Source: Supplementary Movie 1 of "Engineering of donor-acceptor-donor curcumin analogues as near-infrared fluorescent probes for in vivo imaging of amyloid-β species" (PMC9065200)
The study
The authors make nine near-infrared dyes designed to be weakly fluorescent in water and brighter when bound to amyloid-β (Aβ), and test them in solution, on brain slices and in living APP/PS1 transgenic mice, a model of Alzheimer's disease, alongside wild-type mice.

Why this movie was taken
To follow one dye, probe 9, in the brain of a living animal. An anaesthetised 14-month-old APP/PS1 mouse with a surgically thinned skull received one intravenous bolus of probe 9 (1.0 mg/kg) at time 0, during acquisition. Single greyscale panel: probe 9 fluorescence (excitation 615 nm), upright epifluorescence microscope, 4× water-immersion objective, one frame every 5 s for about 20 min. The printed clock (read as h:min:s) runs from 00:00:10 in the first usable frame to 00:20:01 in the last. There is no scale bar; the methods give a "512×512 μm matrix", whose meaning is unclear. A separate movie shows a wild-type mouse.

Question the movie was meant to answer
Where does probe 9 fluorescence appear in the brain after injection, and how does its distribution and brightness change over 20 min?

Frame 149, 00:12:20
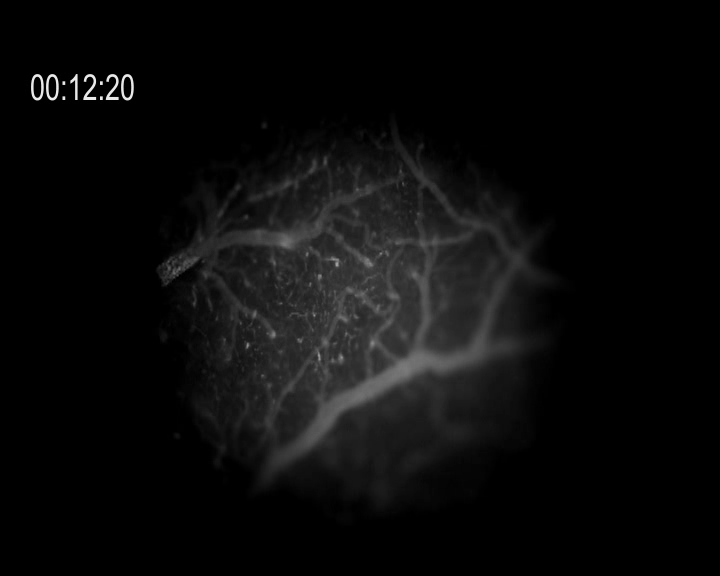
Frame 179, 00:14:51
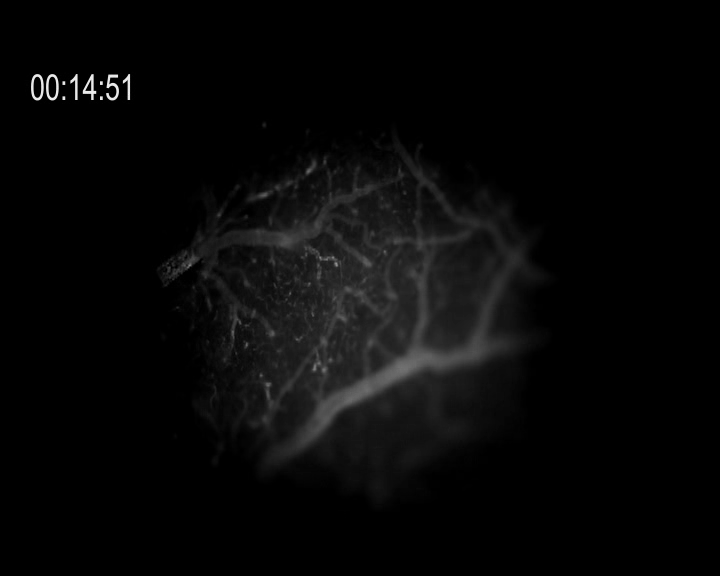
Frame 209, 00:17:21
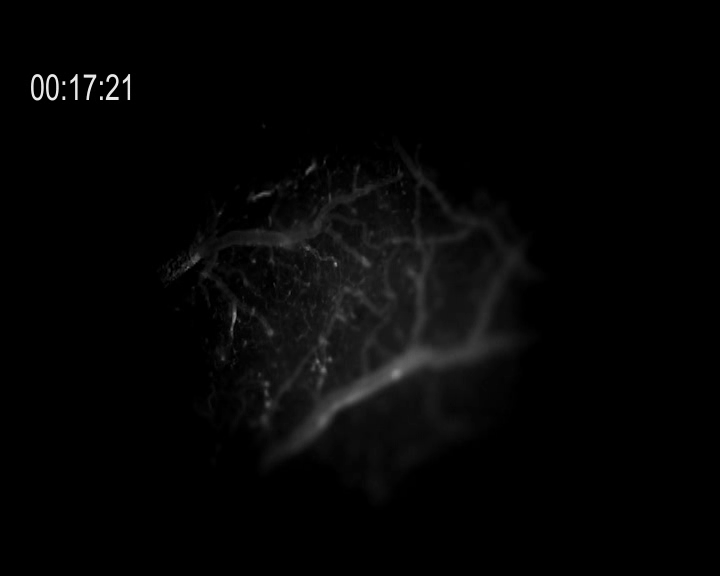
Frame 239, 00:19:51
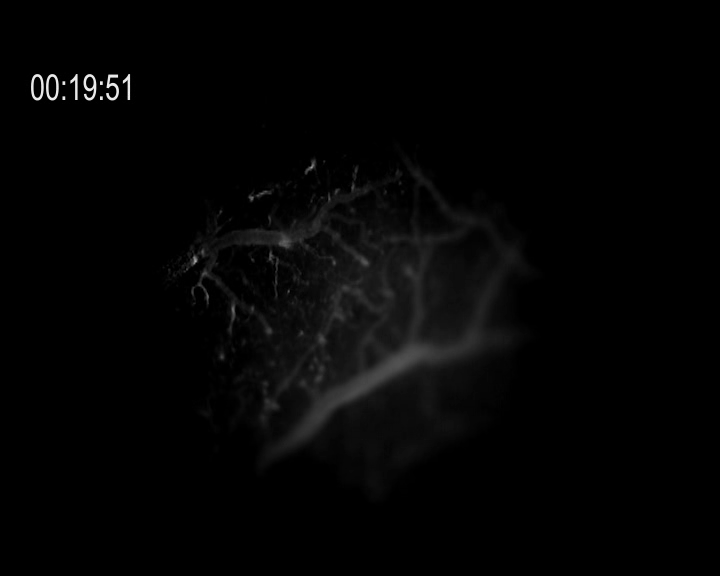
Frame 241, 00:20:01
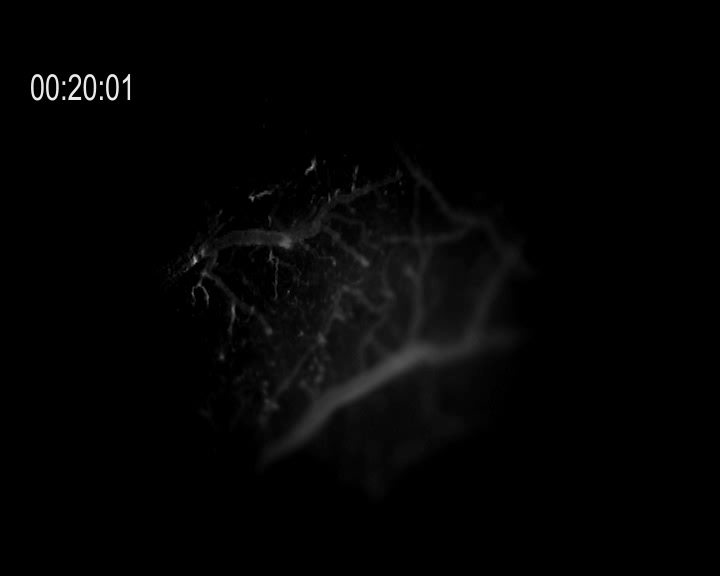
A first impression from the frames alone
Patches brighter than current plasma move backward up the vein, perhaps older dye-rich blood returning. Seen: from about 17:00 a spot creeps toward and past the tributary junction, a second patch follows from the bend as an elongated streak (18:16), then reverses and is flushed at about 18:50-18:55. The patches outshine the rest of the vein while tributaries and haze keep dimming. Inference not tested in the notes: plasma dye falls continuously, so blood parked downstream since an earlier minute would be richer in dye, and backflow would bring it into view. Red cells settling away from the objective and leaving a clear plasma layer, or dye-laden clumps, could also brighten stalled blood.

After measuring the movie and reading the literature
Bright patches drift backward in stalled brain vein
In one surface brain vein of one mouse, bright patches formed and crept backward at a few micrometres per second before being swept away when forward flow seemed to resume; one of three such episodes shows this clearly, and what makes the patches bright is untested.

The tests that would settle the cause (labelled red cells, a second plasma dye, fast flow and depth measurements) cannot be run on this movie. What follows separates what is seen from what is guessed.

Seen: in one large surface vein of one mouse, blood crept backward between about 16:30 and 18:40. A bright spot moved upstream past the first tributary junction at about 8 um/s by my scale estimate; a second formed near the bend, followed, and stretched into a streak; its remnant was gone by about 19:00. A directional correlation test finds upstream drift (lag 6 px per frame, p<0.002), none in five control windows, and recovers synthetic drift exactly. Patches reach 1.9 times the same site's earlier level while tributaries, artery and haze fade. Registration and sharpness are steady.

The vein brightened in three episodes (about 10:00, 13:40 and 16:30 onward), by up to 1.73, 1.20 and 1.90 times, against at most 1.03 in controls. Clear backward drift appears in only one of three. The first shows only a brief drift and then a near-stationary spot; the second is weak. The final reversal reported by the first reader is one remnant's small step, not significant as bulk motion.

Is it old, dye-rich blood returning? I think not, but the case is narrower than it first looked. In the last episode the incoming end is the dimmest and falls to about 0.6 of haze; one nucleus brightens from 90 to 128 in 10 s while nearly still; and the peak matches the local level of about 5:45. Yet downstream dimming is mild in the second episode and absent in the first, and whole-vein signal rises absolutely only in the first. Field-edge position and black clipping also weaken the ratios.

My preferred reading, at about 45%, is red-cell-poor plasma pockets forming in slow blood or entering near tributary mouths. Two patches arise close to known inflow sites, which is suggestive only. Dye-laden clumps remain possible. The stall's cause is unknown: thinned skull, sedation, vehicle or objective pressure could contribute. The other large vein dims slightly too, so the change may not be local. The wild-type movie shows nothing similar but is a poor control because of a spreading bright pool.

Figure 7, Figure S50 and the passages read do not report this. Sluggish surface veins after deliberate clotting are known (PMC9128835), and so is intensity change in stopped blood (PMC6082273). What remains new is a single clear episode of backward patches without a deliberate clot. Its practical message is that late vein brightness here need not track dye supply.

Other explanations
1) Older dye-rich blood returning from downstream (first reader), about 20%. For: motion is upstream; plasma dye falls; whole-lumen signal does not rise in 2 of 3 episodes, as retention allows. Against: in episode 3 the incoming end (s=40-62) dims relative to haze, 0.98 to 0.62, recovering to 0.83 at flush; nuclei brighten in place; the peak of 169 equals that site's level only at about 5:45 (f70), so blood would have been hidden about 11 min. But the dimming is clear in only 1 of 3 episodes: episode 2 is mild (1.01 to 0.91) and episode 1 shows none (0.86 to 0.92). The site is near the field edge and black clipping exaggerates late ratios. Disfavoured, not excluded.
2) Dye-laden platelet, leukocyte or other clumps, about 20%. For: compact spots about 40 um, slow vein; a near-stationary spot in episode 1. Against: they stretch, split, fade and vanish. Not excluded.
3) Brighter tributary plasma entering a stalled vein, about 10% alone. For: location. Against: tributary 1 dims while patches grow. Overlaps with the favoured explanation.
4) Optical artefact (focus, illumination, repeated frames, wall amyloid), under 5%.
Not purely local: another vein (upper left) also dims slightly against haze in all three episodes (for example 1.17 to 1.09 in episode 2), so a wider circulation change is possible.

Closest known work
Nearest: PMC9128835 (opened, passages): after a deliberate photothrombotic clot in a large cortical surface vein, venous flow became sluggish immediately. Same: slow flow in a mouse surface vein. Left as new: no deliberate clot here, and bright plasma-dye patches drifting backward and then being flushed.
PMC6082273 (opened, passages): red-cell aggregation and settling change image intensity of stopped blood in microchannels. Differs: in vitro, no plasma dye.
PMC4605724 (opened, passages): red-cell aggregation slows rat muscle venules at low pressure; discusses settling at low shear. Differs: speckle imaging, dextran-induced.
PMC4245213 (opened, passages): thinned-skull drilling can cause subdural haemorrhage; relevant to a preparation cause.
PMC4332216 and PMC11014502 (opened, passages): thinned-skull pial imaging, surface-venule clotting; no matching episode found.
PMC7656756 (abstract only): partial reversal in deep cerebral veins of preterm infants.
10 searches showed no report of this episode.

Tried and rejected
Drift, focus, duplicated frames and saturation as causes. Generalising reversal to all three episodes: directional test clear in 1 of 3 only. Using a whole-lumen rise as a general argument: 1 of 3. Using downstream dimming as a general argument: clear in 1 of 3 relative to haze. Flush as a measured forward speed: too fast for 5 s frames. Whole-field excess counts between animals: noisy and dominated by the wild-type pool. Threshold tracking of the early front: locked onto a fixed tributary. Summed excess of patch B: measuring range changed between frames; the template also fits f186-194 poorly. Correlation of whole-lumen signals between vessels: shared trends dominate.

